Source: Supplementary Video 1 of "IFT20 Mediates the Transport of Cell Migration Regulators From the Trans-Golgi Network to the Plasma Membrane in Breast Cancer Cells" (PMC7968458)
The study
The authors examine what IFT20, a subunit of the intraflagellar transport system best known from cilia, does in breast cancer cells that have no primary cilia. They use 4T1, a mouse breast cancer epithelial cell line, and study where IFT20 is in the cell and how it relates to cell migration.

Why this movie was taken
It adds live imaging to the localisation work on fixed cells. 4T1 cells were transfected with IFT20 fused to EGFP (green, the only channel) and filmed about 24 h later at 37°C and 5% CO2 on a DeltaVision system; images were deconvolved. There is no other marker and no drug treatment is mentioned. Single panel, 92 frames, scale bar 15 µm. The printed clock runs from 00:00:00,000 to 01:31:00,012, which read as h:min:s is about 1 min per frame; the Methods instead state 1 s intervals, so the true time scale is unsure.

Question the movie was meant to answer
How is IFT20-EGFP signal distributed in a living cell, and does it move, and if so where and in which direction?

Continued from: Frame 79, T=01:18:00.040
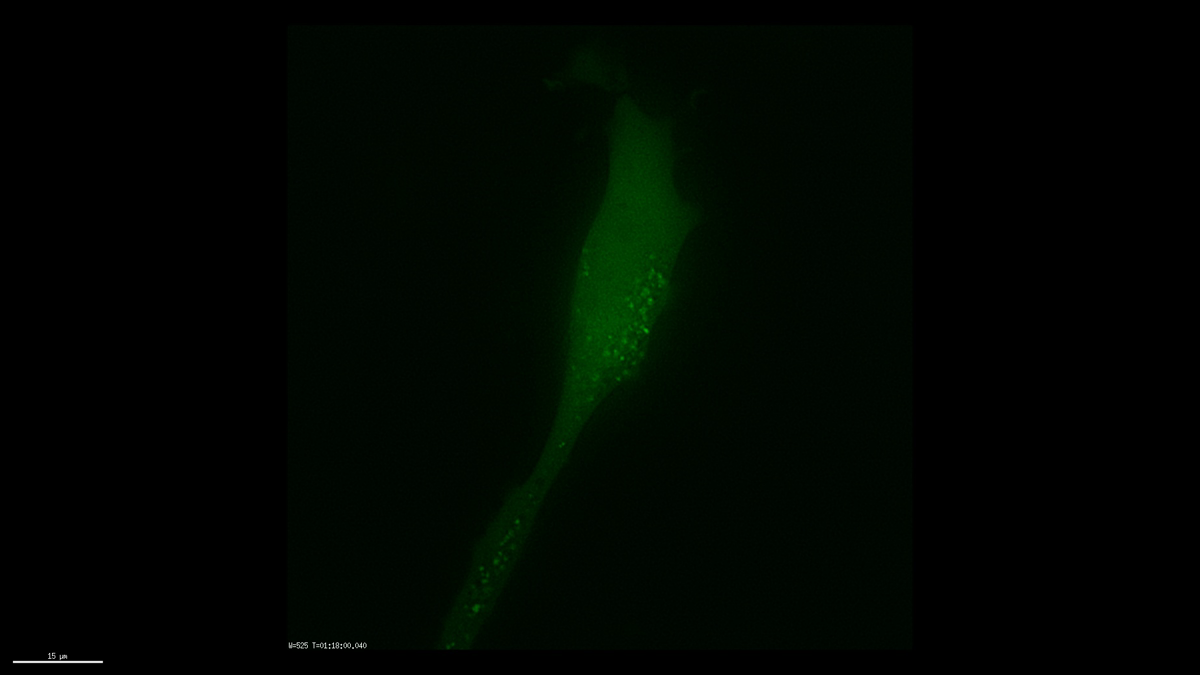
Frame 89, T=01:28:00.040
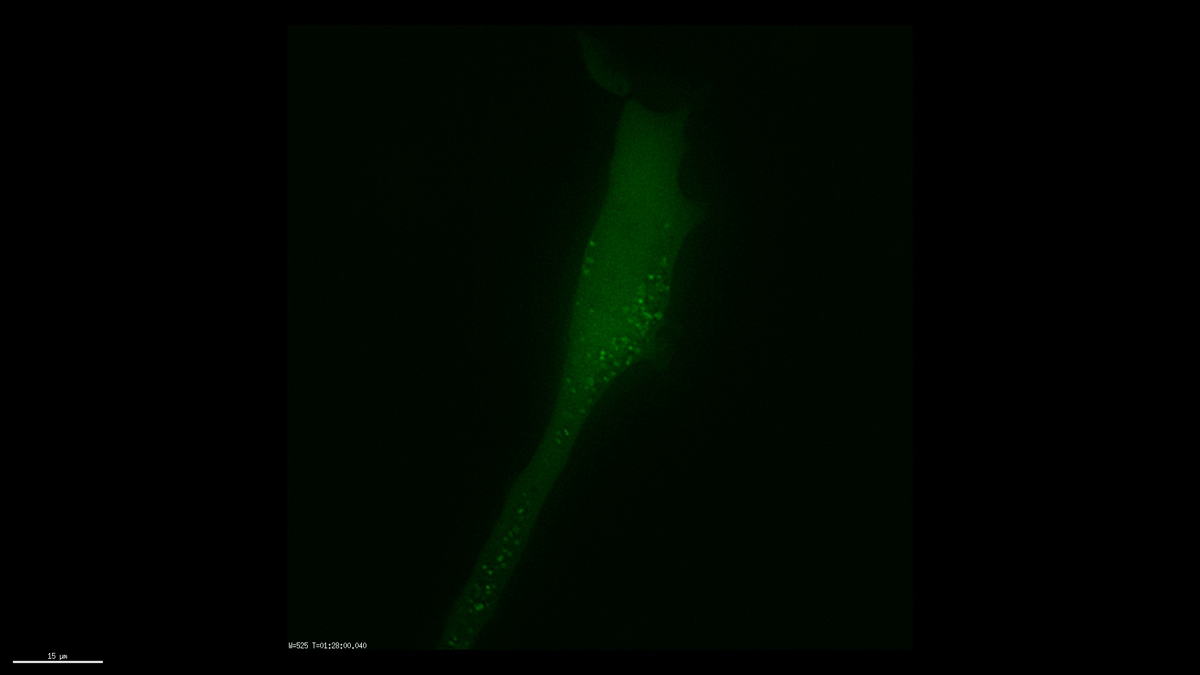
The cell is still rebuilding its edge without settled polarity, while most IFT20 puncta stay where they were. At the short end, the corner on the main cluster's side fills out, sending out and losing fingers from it and from just below it, and a concave edge deepens between it and the neck strand, which suggests cortical tension between adhesions. The piece beyond the neck loses its side finger by 01:26 and narrows into a curved strip. A faint spur pushes out 3 to 4 µm from the low flank after 01:23, probably driven by actin; no puncta clearly enter it. The sheet beside the long process flattens against the shaft.

The pair at the process base continues tipward by about 2 to 3 µm until 01:20, then stays within about 1 µm until 01:27, so the run has ended in a pause. The innermost distal puncta gain about 2 µm toward the body while outer ones gain 1 µm or less, so this group no longer moves as a unit. A faint punctum below the upper flank corner, well beyond the main cluster, holds still for several minutes, then one appears about 4 µm nearer the corner at 01:23 and hovers there. If this is one object, it alternates rests with short hops. Puncta at the cell's two ends therefore move locally and independently, without a shared heading.

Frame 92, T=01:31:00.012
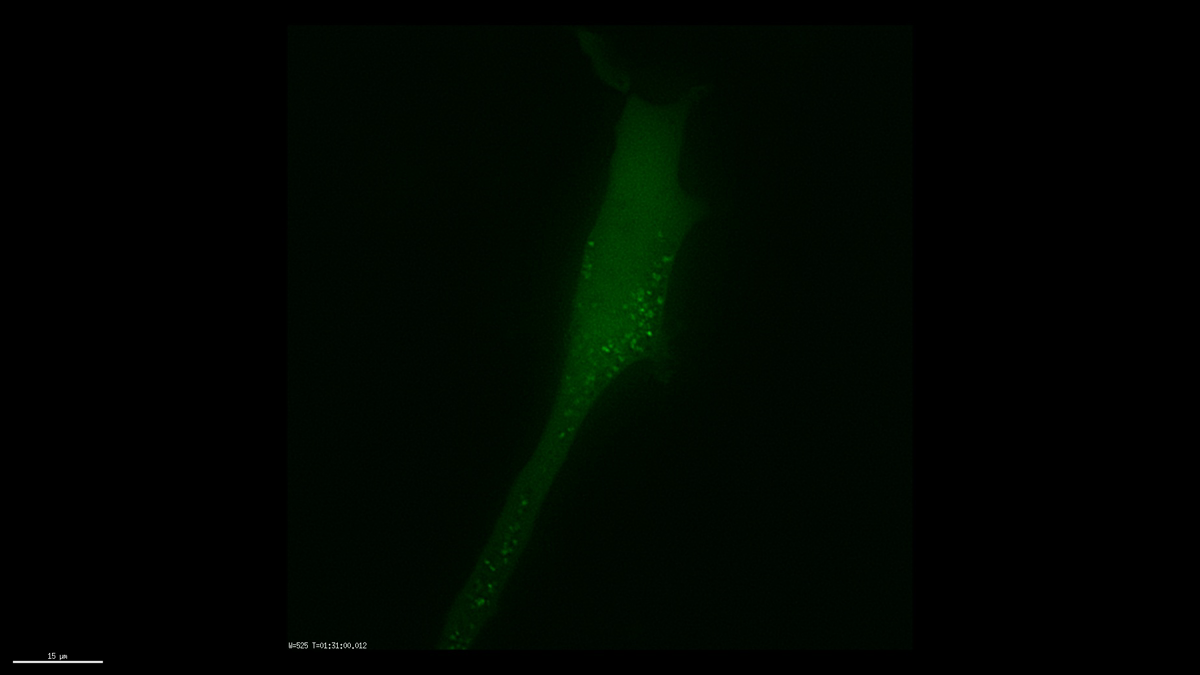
The cell ends the movie still probing in several directions. The second corner at its short end sends out another faint finger, about 4 µm long, mostly by 01:30, and the low-flank spur lengthens by 2 to 3 µm and gains a small, slightly brighter tip. Both are probably actin-driven, and at 1 s per frame they would be implausibly fast. No IFT20 puncta clearly enter either one.

Within the main cluster, puncta rearrange over 1 to 2 µm while the cluster keeps to its flank. The lone punctum below the upper flank corner, if it is one object, moves a few µm toward the cluster and then partly back, as expected for confined or bidirectional motion. The distal puncta edge about 1 µm toward the body, while the puncta at the process base hold.

Over the whole movie, IFT20 is partly diffuse and partly on mobile, probably vesicular puncta concentrated along one flank and the long process. Slow shared shifts probably follow cell reshaping or flow, but in the long process single puncta also passed each other in opposite directions, so some movement is bidirectional transport, probably motor-driven. No lasting net direction or delivery to protrusions is shown; faster sampling with microtubule and Golgi markers would be needed.

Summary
IFT20 in this 4T1 cell, which has no cilium, exists as a diffuse cytoplasmic pool, probably enlarged by overexpression, and as puncta. Some puncta form rings around dark spots, clearest between 13 and 22 min, so they are probably vesicles rather than solid aggregates. Most stay along one flank and the base of the long process, with a second group farther along it.

The cell reshapes throughout without settling on a direction of travel. It cinches a neck at its short end by 15 to 22 min, and extends then withdraws two flank projections between 0 and 34 min. Short-end fingers last only from about 37 to 48 min, a lower-flank shelf grows by 67 min and partly retreats by 78, and new fingers and spurs appear at the short end after 73 min and on the low flank after 83. Actin growth and actomyosin contraction probably drive this. No clear stream of puncta enters any of these. The edge speeds fit the printed clock, not 1 s frames.

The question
The movie answers most of this. Distribution is clear: the frames at 0, 22, 43, 78 and 91 min all show diffuse IFT20 plus puncta concentrated on one flank and in the long process, and few toward the short end.

The puncta move, and in the long process they move both ways. Between 9 and 23 min one bright punctum travels about 10 µm tipward, backing up once, while between 13 and 29 min a paired punctum travels about 8 µm and a fainter one about 7 µm toward the body. They pass each other in the same shaft, whose outline hardly changes, and so clear its middle by about 30 min. Flow cannot easily do this, so bidirectional motor transport is probable, though no motor or microtubule is labelled. Net speeds of about 0.5 to 0.7 µm/min are slow for motors, so fast runs are probably broken by pauses and reversals, and one-minute sampling would hide them.

Other shifts are shared and look passive. The main cluster shifts by 1 to 3 µm with the cell, and the distal group moves tipward from 49 to 54 min, then ends about 5 µm nearer the body at 91 than at 43 min. No lasting net direction toward an edge is shown.

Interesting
IFT20 rings around dark spots suggest protein on the membrane of enlarged vesicles, possibly endosomes; in T cells IFT20 associates with Rab5, Rab4 and Rab11 endosomes (PMC9603483). I am moderately confident they are vesicles but not of their identity, and deconvolution or overexpression could contribute. Tagging endogenous IFT20 and imaging with Rab5, Rab7, Rab11 and Golgi markers would test this.

Puncta passing each other in the long process suggest that IFT20 carriers engage opposing motors without any cilium. A dark vacuole also travels about 10 µm tipward after 61 min while the distal puncta end nearer the body. My confidence in two-way movement is high, and in motors moderate. Second-scale imaging with a microtubule marker, plus nocodazole or dynein inhibition, would test it.

The main cluster keeps to one flank while projections there and elsewhere come and go. It may be anchored near the Golgi or centrosome rather than following the leading edge; in other tumour cells IFT20 sits at the cis-Golgi and promotes Golgi-derived microtubules (PMC5428335). The persistence is clear, the anchor a guess. GM130 and pericentrin markers, then GMAP210 depletion, would test it across many cells.

